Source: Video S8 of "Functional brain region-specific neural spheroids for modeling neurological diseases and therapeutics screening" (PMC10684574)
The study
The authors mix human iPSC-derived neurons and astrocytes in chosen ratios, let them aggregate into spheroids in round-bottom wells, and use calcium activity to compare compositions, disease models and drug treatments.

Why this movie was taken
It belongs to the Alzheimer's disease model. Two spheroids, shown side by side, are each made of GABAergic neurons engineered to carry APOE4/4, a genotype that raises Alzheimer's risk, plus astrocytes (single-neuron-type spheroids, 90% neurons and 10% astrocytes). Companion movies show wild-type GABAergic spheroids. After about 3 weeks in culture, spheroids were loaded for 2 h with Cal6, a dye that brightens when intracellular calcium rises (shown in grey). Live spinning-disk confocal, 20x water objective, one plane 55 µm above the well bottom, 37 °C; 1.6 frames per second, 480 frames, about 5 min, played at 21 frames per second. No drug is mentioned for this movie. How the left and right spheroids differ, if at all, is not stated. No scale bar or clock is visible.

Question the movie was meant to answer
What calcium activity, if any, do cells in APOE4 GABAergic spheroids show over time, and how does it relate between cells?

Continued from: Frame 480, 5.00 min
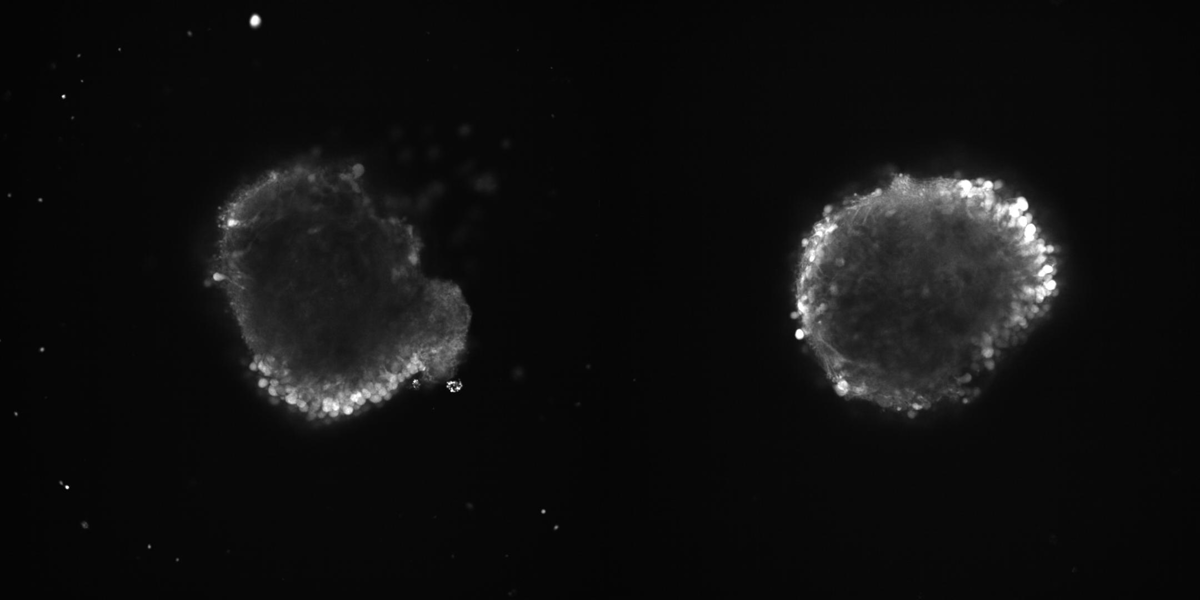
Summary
Each spheroid packs APOE4/4 GABAergic neurons with a few astrocytes; calcium enters neurons when they fire, is released from stores mainly in astrocytes, and is then pumped out of the cytosol. Both spheroids burst rhythmically for five minutes. In the left one, the lower rim and core rise together about 24 times, every 14 to 15 seconds at first and mostly every 9 to 13 seconds later. In the right one, the interior and upper rim rise about 30 times, usually every 8 to 11 seconds. A burst takes two to three seconds to rise and several to decay; its size in the most active tissue falls from about 20% to about 10%.

Some cells keep other schedules. A left marginal soma, with its process, shows over 30 sharp rises, a median of 7 seconds apart. The left side lobe and granular upper-left rim fade to about 30 to 40% of their starting signal without bursts, while the left core keeps about two thirds and the right interior about 80 to 90%.

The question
The movie answers it well for activity and timing. Cells in both spheroids show repeated calcium transients, and within each spheroid much of the tissue rises together: widely separated regions correlate at about 0.94 to 0.97, although light scattered from the rim inflates this. About 60% of resolvable, unsaturated somata still follow their network after local haze is subtracted. The two spheroids are not in step. No wave front is resolved at 0.6 s per frame, though some rim somata lag by one to three frames. Other cells skip bursts or fire between them. Saturated somata could hide rises, and cell identity is unresolved. The wild-type companion movie with the same dye also shows shared bursts, clear in one spheroid (about every 9 seconds) and weaker in the other, so rhythmic synchrony is not specific to APOE4; two spheroids each cannot show a genotype difference.

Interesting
First, a nominally GABAergic tissue synchronises itself. Depolarising GABA is one candidate: in immature rodent hippocampus, GABA and glutamate together drive synchronous events at 0.05 to 0.5 Hz with calcium entry [PMC5572250], a range that includes these bursts. Electrical coupling, which promotes synchronous firing between cortical interneurons [PMC4987578], or a few contaminating glutamatergic cells could also do it. I am confident of the synchrony, not of its cause. In human cortical spheroids tetrodotoxin abolished such rhythms [PMC7581002]; tetrodotoxin, bicuculline, NBQX, bumetanide and a gap-junction blocker would separate the options here.

Second, cells differ in time course. The left marginal soma rises within about a second and recovers in several, coinciding with network bursts only somewhat more often than chance, so it is probably a weakly coupled neuron. One cell on the right upper-left rim instead rises near 1.42, 2.52 and 3.95 min and decays over tens of seconds, perhaps an astrocyte. Later GFAP/MAP2 staining would test this.

Third, the left lobe and upper-left rim never visibly burst and fade most. Dead or disconnected cells that leak dye would fit, but bleaching contributes, since the wild-type spheroids also lose about half their signal. Early saturation hides any first-minute bursts in the lobe. A viability dye and a calcium-insensitive reference dye would help.

